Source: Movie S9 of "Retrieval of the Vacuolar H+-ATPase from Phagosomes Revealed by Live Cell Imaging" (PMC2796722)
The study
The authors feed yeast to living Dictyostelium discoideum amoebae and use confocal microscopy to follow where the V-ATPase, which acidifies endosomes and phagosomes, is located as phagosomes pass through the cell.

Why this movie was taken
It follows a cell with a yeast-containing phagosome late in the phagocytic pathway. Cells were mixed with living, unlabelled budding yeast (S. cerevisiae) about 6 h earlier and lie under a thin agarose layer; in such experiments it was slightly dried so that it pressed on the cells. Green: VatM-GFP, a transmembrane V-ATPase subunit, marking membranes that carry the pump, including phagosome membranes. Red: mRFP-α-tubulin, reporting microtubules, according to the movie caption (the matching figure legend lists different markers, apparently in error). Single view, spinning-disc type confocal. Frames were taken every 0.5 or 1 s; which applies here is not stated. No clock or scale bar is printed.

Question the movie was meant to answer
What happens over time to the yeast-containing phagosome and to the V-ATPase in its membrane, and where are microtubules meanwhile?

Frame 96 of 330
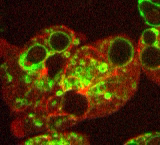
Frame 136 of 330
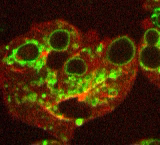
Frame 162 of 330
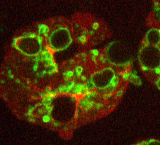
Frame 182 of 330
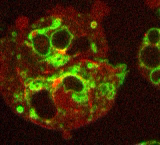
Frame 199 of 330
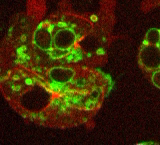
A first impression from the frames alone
A pump-bearing vacuole pinches off just before the parent opens to the medium. Seen: a lobe joined by a neck is present in frame 123 and is a separate VatM-lined vacuole by frame 132. The parent rim then fades and opens toward the medium by frame 160. The vacuole is deformable while the parent keeps a round form until it collapses. Inference: the compartment separates fluid and part of its pump-bearing membrane from a rigid yeast, then the remainder is exocytosed. The short delay suggests coupling: loss of the fluid part may bring the taut parent membrane against the plasma membrane, or one mechanical or signalling event may drive both. Because rim brightness looks similar on both products, this saves some pump by partition, unlike retrieval in small vesicles that clears the parent. Yeast release itself is not seen, and one example cannot establish coupling.

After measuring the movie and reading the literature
Pump-rich vacuole splits off before phagosome opens
In a squeezed amoeba, a compartment holding a yeast swells, pinches off a large vacuole carrying part of its proton pumps, and opens to the outside about half a minute later, as the source paper already reports for this same cell.

What cannot be tested comes first. This movie carries no pH, fluid, yeast, actin or dynamin marker and a single plane, so contents of the products, the moment of first contact with the medium and the cause of neck closure are inferred or taken from other movies.

The event is real (1 of 1 here) and is the one for which the authors published the movie. A phagosome lies at the edge of a squeezed cell. Its outline changes little for about 110 frames, then its section grows from about 537 to 608 and then 678 px. A lobe with a neck is visible at frame 123, the neck is drawn out at 131, and the vacuole is free at 132. Its rim is 10-20% brighter than the parent's by medians; means give a larger, unstable difference. So each product takes pump, and the vacuole is not poorer in it.

The parent rim falls from about 97 to 88 during lobing, then to 60 by frame 150, while the vacuole and a neighbour's phagosome hold steady, which excludes bleaching. A bleb with a pump-labelled rim is seen at 142, about 15 frames before visible opening at 157-158. Figure time stamps give about one second per frame.

Partition of fluid away from yeast is supported by Movie S12, where labelled fluid flows into the vacuole and yeast stay behind. That fluid loss triggers opening is not supported: in the one movie with a readable pH signal (S13), the yeast brightens before the vacuole leaves, and here the parent only returns to its earlier size. Nor is the delay tight: in S11 and S13 yeast stay held for about 100 frames or more after separation.

A large vacuole separates before release in 3 of 5 other movies opened (S11, S12, S13). S8 shows a small vacuole without obvious swelling; S5, normal exocytosis, shows none. These movies were selected by the authors. Their own count is expansion followed by vacuole separation in 11 of 14.

The source paper, the nearest known result, reports all of this. Figure 5B is this cell and Figure S1 follows it later; both were opened. The text ascribes swelling to medium entering the phagosome and says the vacuole recovers part of the pump. Searches found only the normal retrieval route elsewhere.

What remains is small: most pump loss follows neck closure, as if a first narrow pore held membrane protein back. Earlier dimming speaks against it, and one cell cannot settle it. Interest is low.

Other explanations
1. Loss of fluid triggers fusion, about 5%. For: VatM is seen on the plasma membrane about 10 s after separation. Against: swelling starts about 20 s earlier; FITC brightens before separation in S13; the delay to full release is not tight: yeast remain held at the cell for about 100 frames or more after separation in S11 and S13, against 26 in S9, with frame intervals unverified in those movies.
2. Unrelated vacuole merely touching, under 2%. Against: continuous neck 123-131, dextran passing through the neck in S12.
3. Focus or bleaching as the cause of fading, under 3%. Against: stable vacuole and neighbour rims, one-sided final loss. A focus contribution to the lobe's sudden appearance at 122-123 remains possible.
4. Contractile vacuole as the separating body, under 3%. Against: dajumin-GFP control, read as Fig S4 legend only.

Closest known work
PMC2796722 (opened; the source) is the nearest: same cell, same sequence, same reading of pump recovery, with more cases and pH, fluid and actin tests. Left as new: only the rim measurements and the timing of the bleb in one cell, no new biological claim. PMC5900056 (opened passages): Cryptococcus in Dictyostelium, V-ATPase removed before constitutive exocytosis, the normal route, no large pump-bearing vacuole in the passages read. PMC5450189 (abstract only): Mroh1 and WASH in neutralising lysosomes, normal route. PMC10501449 (abstract only): fusion pores of large secretory vesicles expand, stabilise and constrict, in fly salivary gland, no separating vacuole.

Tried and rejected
Repeated or spliced frames: none. Bleaching: rejected by neighbour and vacuole rims. First vacuole trace drifted off after frame 130 and was replaced by seeded traces (then 29). Membrane gain: perimeter of both products (86+61 px) exceeds the original (83 px) at comparable density, hinting at added VatM-bearing membrane; not claimed, since cells are flattened, one plane is seen, and the Fig 10 legend already describes endosomes incorporated during expansion. S11 cannot give VatM partition because FITC-yeast and GFP share a channel.

